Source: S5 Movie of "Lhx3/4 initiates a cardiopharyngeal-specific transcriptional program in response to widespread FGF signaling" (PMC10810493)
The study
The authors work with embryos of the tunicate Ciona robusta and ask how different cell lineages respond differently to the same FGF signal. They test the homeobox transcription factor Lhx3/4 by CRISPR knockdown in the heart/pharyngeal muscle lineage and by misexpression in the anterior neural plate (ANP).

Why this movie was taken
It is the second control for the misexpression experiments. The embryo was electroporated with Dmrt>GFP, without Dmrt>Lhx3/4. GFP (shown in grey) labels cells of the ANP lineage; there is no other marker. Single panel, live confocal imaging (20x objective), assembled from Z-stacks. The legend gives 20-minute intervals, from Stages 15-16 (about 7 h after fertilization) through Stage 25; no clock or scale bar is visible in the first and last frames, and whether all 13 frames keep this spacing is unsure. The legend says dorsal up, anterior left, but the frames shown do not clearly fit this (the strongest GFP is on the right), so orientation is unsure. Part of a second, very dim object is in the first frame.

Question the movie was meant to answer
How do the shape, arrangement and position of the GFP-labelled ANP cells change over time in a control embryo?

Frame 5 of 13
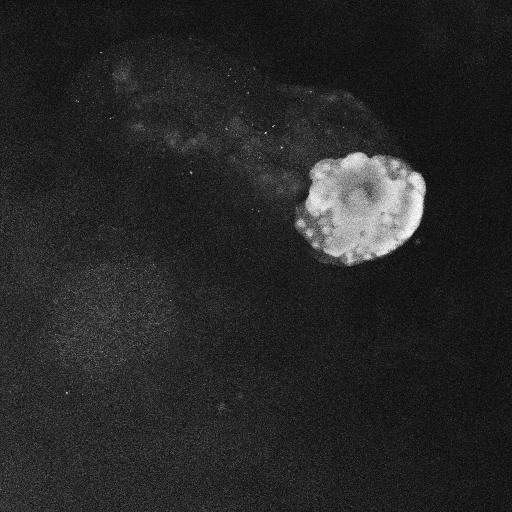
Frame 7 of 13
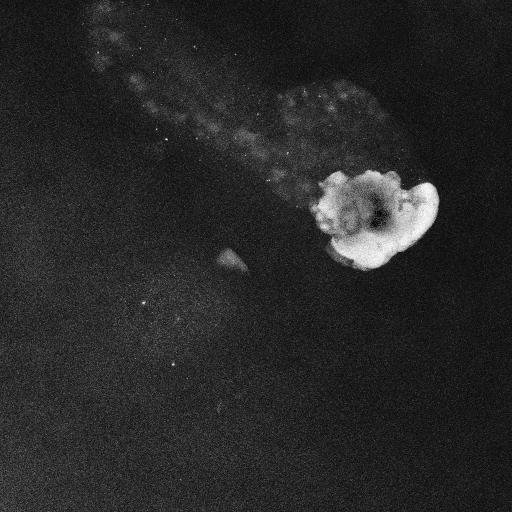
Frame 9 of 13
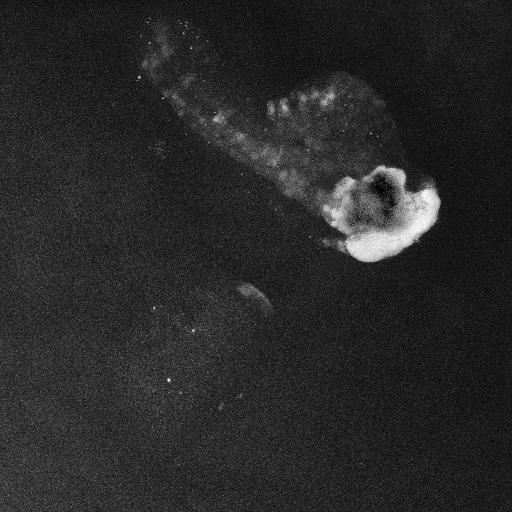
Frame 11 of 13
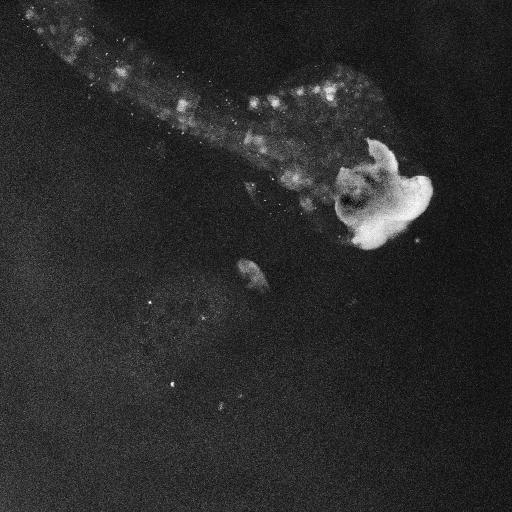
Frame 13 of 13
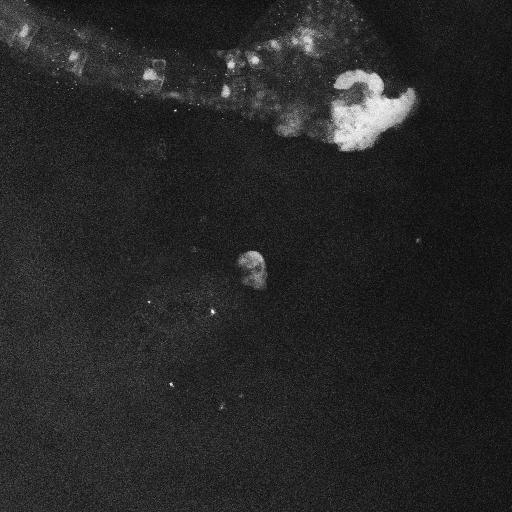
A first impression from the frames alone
A strip of labelled tissue extends from the inner mass and curls into a hook around a dim space. Seen: the front lobe thickens (frame 10), becomes a tapered prong (11), its tip turns toward the tail (12), and the strip arches into a hook (13). Between frames 11 and 12 the trunk spot row hardly changes while the prong bends, so a whole-embryo roll is a weak explanation for that step; frame 13 also includes a whole-embryo shift. According to the notes, the first control embryo forms a similar strip. Inference: this could be a sensory vesicle wall bending round its lumen, a fold or duct linking brain and oral ectoderm, or a row of cells extending into the trunk. The background does not describe it, and it would be a useful landmark for scoring the Lhx3/4 embryos.

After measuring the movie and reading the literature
Hook around the forming brain: already published
In two of two filmed normal sea-squirt embryos, labelled front-of-brain tissue ends as a hook or near-ring around what is probably the forming brain cavity; the source paper already describes and draws this, and part of the dark interior in two earlier frames is an image artefact.

Two limits come first. No Z-slices or lumen, membrane or neuron markers exist here, so what bends and why is untested. And one step the reader leaned on, the bend from frame 11 to 12, is visible but not resolved by measurement: turning is 67 degrees (range 43-94) then 70 (47-90), and the tip moves about 5 px relative to the trunk.

As a Ciona embryo becomes a larva, the posterior part of its anterior neural plate sinks in to form the anterior sensory vesicle, the front of the brain, while the anterior part makes the palps. In this control a labelled strip stands out as a prong in frame 11 and is an arch in frame 13. From 12 to 13 it is longer (51 to 62 px) and more bent (length/chord 1.13 to 1.33, ranges not overlapping), although the embryo also shifts. The strip is continuous in projection.

Other measurements go against the reader. In frames 8-10 the inner rim already arches, and it traces longer and more turned than in frames 11-12, so the hook does not simply extend from frame 10. The core of frames 9-10 is darker than every far-field pixel, in 2 of 13 frames here and in no tested frame of the other 4 movies; that is not plain absence of GFP, and its cause is unknown. The space in frame 13 is different: 73, between trunk 56 and wall 192.

A hook appears in 2 of 2 control embryos. In S4 the course is clean: 78 degrees of turning in frames 11-12, 137 in 13, and 150-172 in the near-ring of 14-15. In 0 of 3 Lhx3/4 embryos does a hook curl into a ring, but prongs and holes occur and views differ.

The source paper already reports this. Presumed Eminens-like neurons form a ring around the developing sensory vesicle by stage 25, which fails with Lhx3/4. Fig 5Eiii marks it and Fig 5F draws it side-on as a C; S4 Fig is too early to show it. The proposed landmark is the authors' own.

Linking the S5 hook to the S4 ring is inference, about 80%. Whether it is vesicle wall or a few migrating neurons is open; the strip's breadth fits either. The paper behind the Eminens claim could not be read. What is left as new is small: measurements of the bend in two embryos, and a caution about dark cores.

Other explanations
1. Roll of the head or embryo re-exposing an existing edge. For: arch already at frames 8-10, crescent outline changes at 10-11, whole shift at 12-13, small tip motion at 11-12. Against: trunk spots nearly still at 11-12 (shift about 2 px); S4 forms its hook over several frames with little visible trunk change. Sole cause about 15%; contributor to the 10-11 and 12-13 steps about 50%. Digital rotation of a stack could not be tried.
2. Image artefact. For: core of frames 9-10 darker than all far field, unique among the 5 movies; cause unknown, detector overload or processing is inference. Against for the hook: in frame 13 and S4 14-15 the interior is above trunk and background. About 5% for the hook; likely for the dark core of frames 9-10.
3. Oral duct or fold to the mouth. Against: free tip points toward the trunk, away from the palp-side crescent; untested by marker; about 5%.
4. Cells migrating freely into the trunk. Against: strip stays attached and curls back; about 5%.
Rival 1 as contributor is compatible with the main reading, so these do not sum to one.

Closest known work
PMC10810493 (source, opened): nearest. Same construct, stage and structure, shown in S4 and Fig 5. Left as new: only frame-by-frame measurements of the bend in S4 and S5 and the warning about dark cores in frames 9-10.
PMC8450388 (opened at passages): review; Dmrt1-driven Kaede marks the a-lineage, sensory vesicle has a lumen; no hook or ring in passages read.
PMC8276506 (opened at passages): only reference-list passages returned; no hook seen.
PMC6978789 (tried): not in the open collection, not read, so the Eminens migration claim is unchecked.
Searches: no independent movie of this step in titles and openings.

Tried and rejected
Mask around the bright mass missed the frame 9 core and was replaced by patch readings and a convex-hull test over all movies. Endpoint jitter did not support a measured bend between frames 11 and 12. Dark core of frames 9-10 as a simple lumen: rejected. Monotonic extension from frame 10: rejected. Free migration into the trunk: rejected, strip stays attached. Three-spot trunk registration was used only for 11 to 12; frame 13 matching was too uncertain because the embryo shifts about 50 px.

